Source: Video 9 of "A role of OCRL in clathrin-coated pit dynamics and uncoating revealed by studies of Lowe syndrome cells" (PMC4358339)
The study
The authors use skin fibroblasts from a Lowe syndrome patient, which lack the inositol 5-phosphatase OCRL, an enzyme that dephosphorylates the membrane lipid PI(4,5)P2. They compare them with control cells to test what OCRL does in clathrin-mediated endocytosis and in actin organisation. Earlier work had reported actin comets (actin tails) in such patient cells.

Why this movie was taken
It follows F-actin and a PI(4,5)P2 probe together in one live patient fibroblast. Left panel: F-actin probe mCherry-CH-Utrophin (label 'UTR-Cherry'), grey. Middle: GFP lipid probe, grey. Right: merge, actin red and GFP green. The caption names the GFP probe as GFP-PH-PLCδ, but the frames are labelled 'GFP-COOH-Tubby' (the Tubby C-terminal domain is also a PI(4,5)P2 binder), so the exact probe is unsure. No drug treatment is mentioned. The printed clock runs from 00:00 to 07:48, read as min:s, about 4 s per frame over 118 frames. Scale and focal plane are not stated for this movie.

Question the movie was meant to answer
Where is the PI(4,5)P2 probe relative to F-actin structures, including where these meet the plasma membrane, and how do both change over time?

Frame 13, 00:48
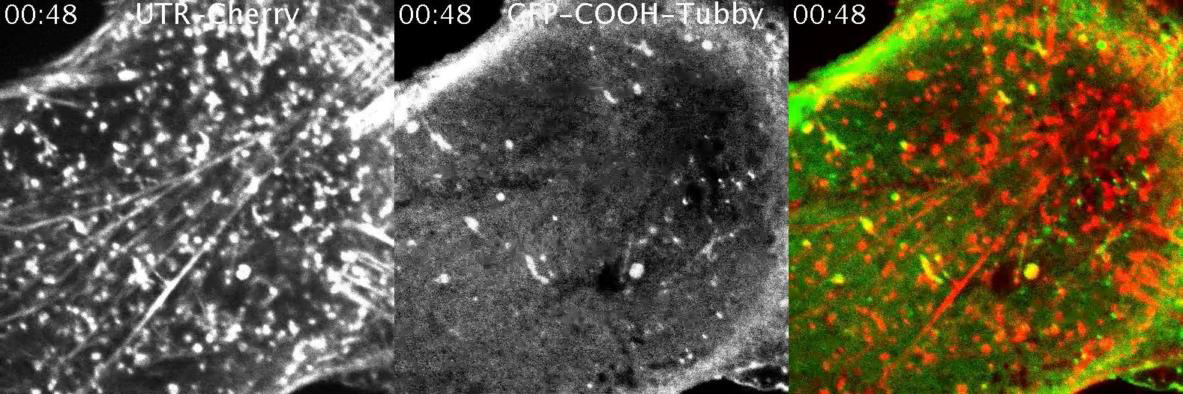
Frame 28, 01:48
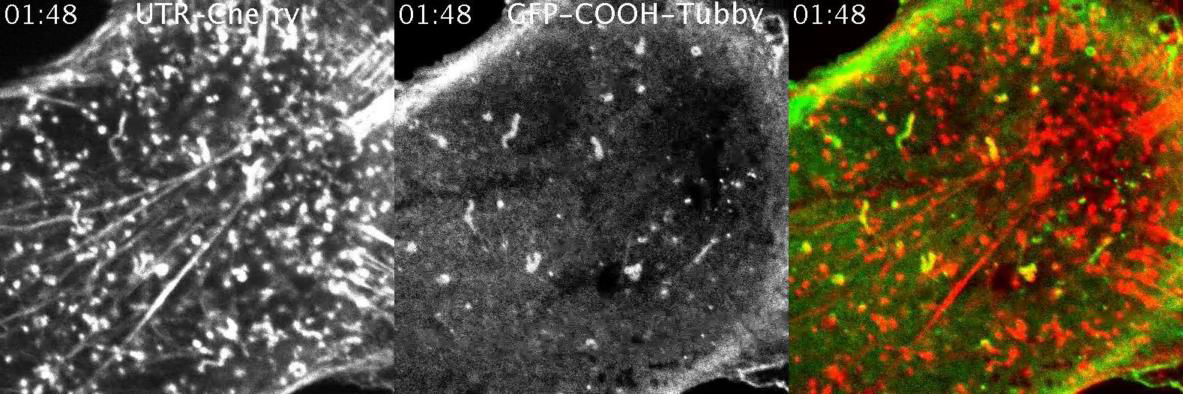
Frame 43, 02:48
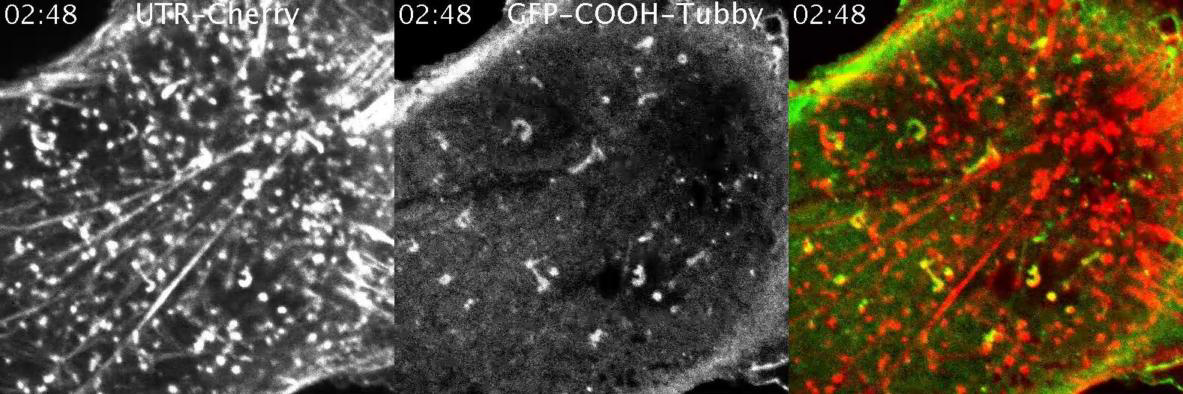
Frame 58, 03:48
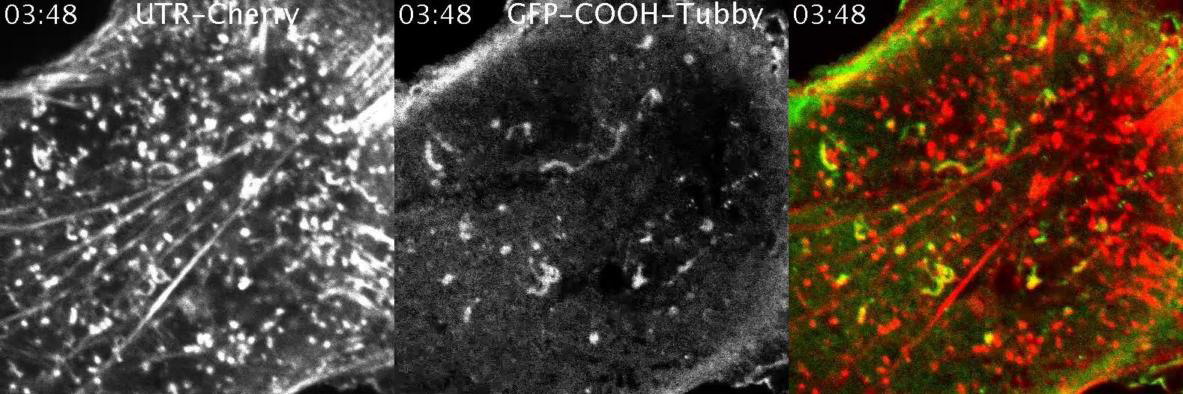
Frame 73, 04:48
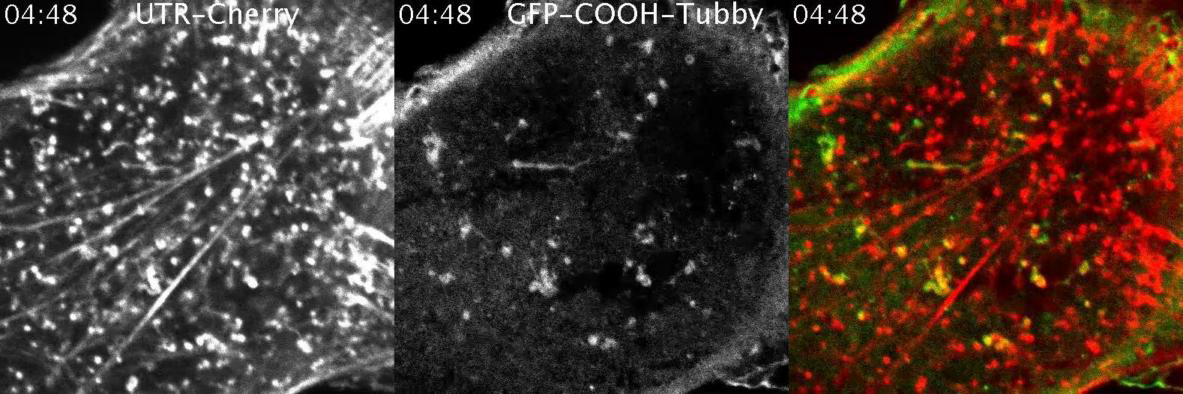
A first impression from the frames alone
PI(4,5)P2-probe enrichment appears after F-actin at several sites, the reverse of a simple lipid-first sequence. Seen in the frames: actin foci or moving actin fronts are visible first and gain probe signal about 8-16 s later. At about 00:44 and 03:08-03:12 this happens where a comet-like front arrives or slows. Known: PI(4,5)P2 normally acts upstream of N-WASP and Arp2/3. Inference: actin may push, fold or gather plasma membrane, producing the lipid-rich structures, so some shared structures could be a product of comets and not their origin. Alternatives are membrane rising into focus, or an early lipid signal hidden under the bright diffuse probe.

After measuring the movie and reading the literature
Some actin comets gain membrane-lipid probe after arriving
In one Lowe syndrome patient cell, several actin spots and moving actin comets light up with a membrane-lipid probe only seconds after the actin is there, which the paper's own caption explains as comets hitting the outer membrane and becoming wrapped in it.

Comets in OCRL-deficient cells start on endocytic vesicles. Since PI(4,5)P2 helps to start actin assembly, a lipid-first order might be expected. The first reader saw actin first at several places and suggested that comets push or gather plasma membrane.

What stands against a general rule comes first. When I picked events by new actin, 18 of 104 foci became probe-positive, and there the probe had already risen on average. Where both signals were new, the order flipped with the channel used to choose the events. The 11 s median delay is no larger than shuffled windows can give. In crops of the 03:08 cluster and the V-shaped figure, small probe spots are already present, so their order is equivocal. 'The reverse sequence' is therefore not a law of this cell.

Still, actin-first events exist. At 42 of 57 newly probe-positive sites actin had increased 16 to 8 s beforehand. The mean gain was 26 grey levels, against about zero at random times and at neighbouring positions. Among the 17 sites away from older probe structures, 12 showed this. Crops give five clear examples in which a comet arrives, or an actin focus already stands, and the probe lights about 4 to 24 s later. The paper's SNX9 movie shows no such actin gain before SNX9; the OCRL movie shows none that is significant, but is a weak control. No other movie shows this lipid probe with actin.

The probable cause is mechanical: a probe-dark comet strikes the plasma membrane and pushes it out, and the wrapping membrane is bright. Order is what I saw; cause is untested in this movie. Sharpening of the actin signal around onset leaves movement into focus open, and a sheath wider than the actin was not resolved. Support for the cause is the authors': the Video 9 caption says comets are probe-negative until they touch the plasma membrane and are then enveloped. Figure 7B shows sheathed comets at the bottom of the cell, and Figure 7 supplement 1C follows one in a control cell overexpressing a PI4P 5-kinase. Listeria protrusions are the known parallel.

This does not overturn lipid-first signalling. In Figure 6, depleting PI(4,5)P2 gradually removes comets, and the authors suggest that the lipid on vesicles is scarce or shielded. The vesicle that starts a comet and the membrane it later meets are different places. Probe-first cases may be actin entering evaginations already formed, since 16 of 18 lay near one, but many other sites do too.

The reader's idea is right for some structures and is the published message of this movie. Only rough timing, with its bias exposed, is added.

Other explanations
(a) Membrane or comet moving into focus: not excluded, about 0.1. UTR local sharpness rises around onset (0.100 at -32 s to 0.119 at +8 s), more than the slow global drift (0.088 to 0.105 over the movie); a brighter new object would do the same.
(b) Early lipid on the vesicle tip hidden by diffuse probe, too low, or shielded by actin: not excluded, and raised by the authors. It concerns comet origin, not the later sheath.
(c) New PI(4,5)P2 made after actin: about 0.04; no test here.
(d) Trigger bias: real, and enough to make a general 'actin first' law unsupported. It does not explain the single crops.
(e) Bleed-through of red into green: unlikely, as 86 of 104 new actin foci stay below the GFP threshold.
(f) Channel delay: sequential excitation at 0.25 Hz is stated for TIRF; within one 4 s frame it would be too short for the delays of two frames or more.

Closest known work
PMC4358339 (opened: passages and six figures): same movie, same order, same mechanism; onset times not plotted in what I read. PMC3930863 (opened, passages): Listeria propelled by actin contacts host plasma membrane and remodels it into protrusions; same mechanics, a bacterium, no lipid-probe timing. PMC3728924 and PMC5674896: abstract openings only. Left as new: only a rough timing with its trigger-dependent bias.

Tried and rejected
Lag median as headline: within its shuffled null. Derivative cross-correlation: peak 0.09 at 0 s, uninformative. Sites new in both channels: sign flips with trigger. Mirror test from actin onsets: went against a general rule. Sheath width: not resolved. OCRL as clean negative control: weakened by its small actin rise. Literature searches found no separate timing study.

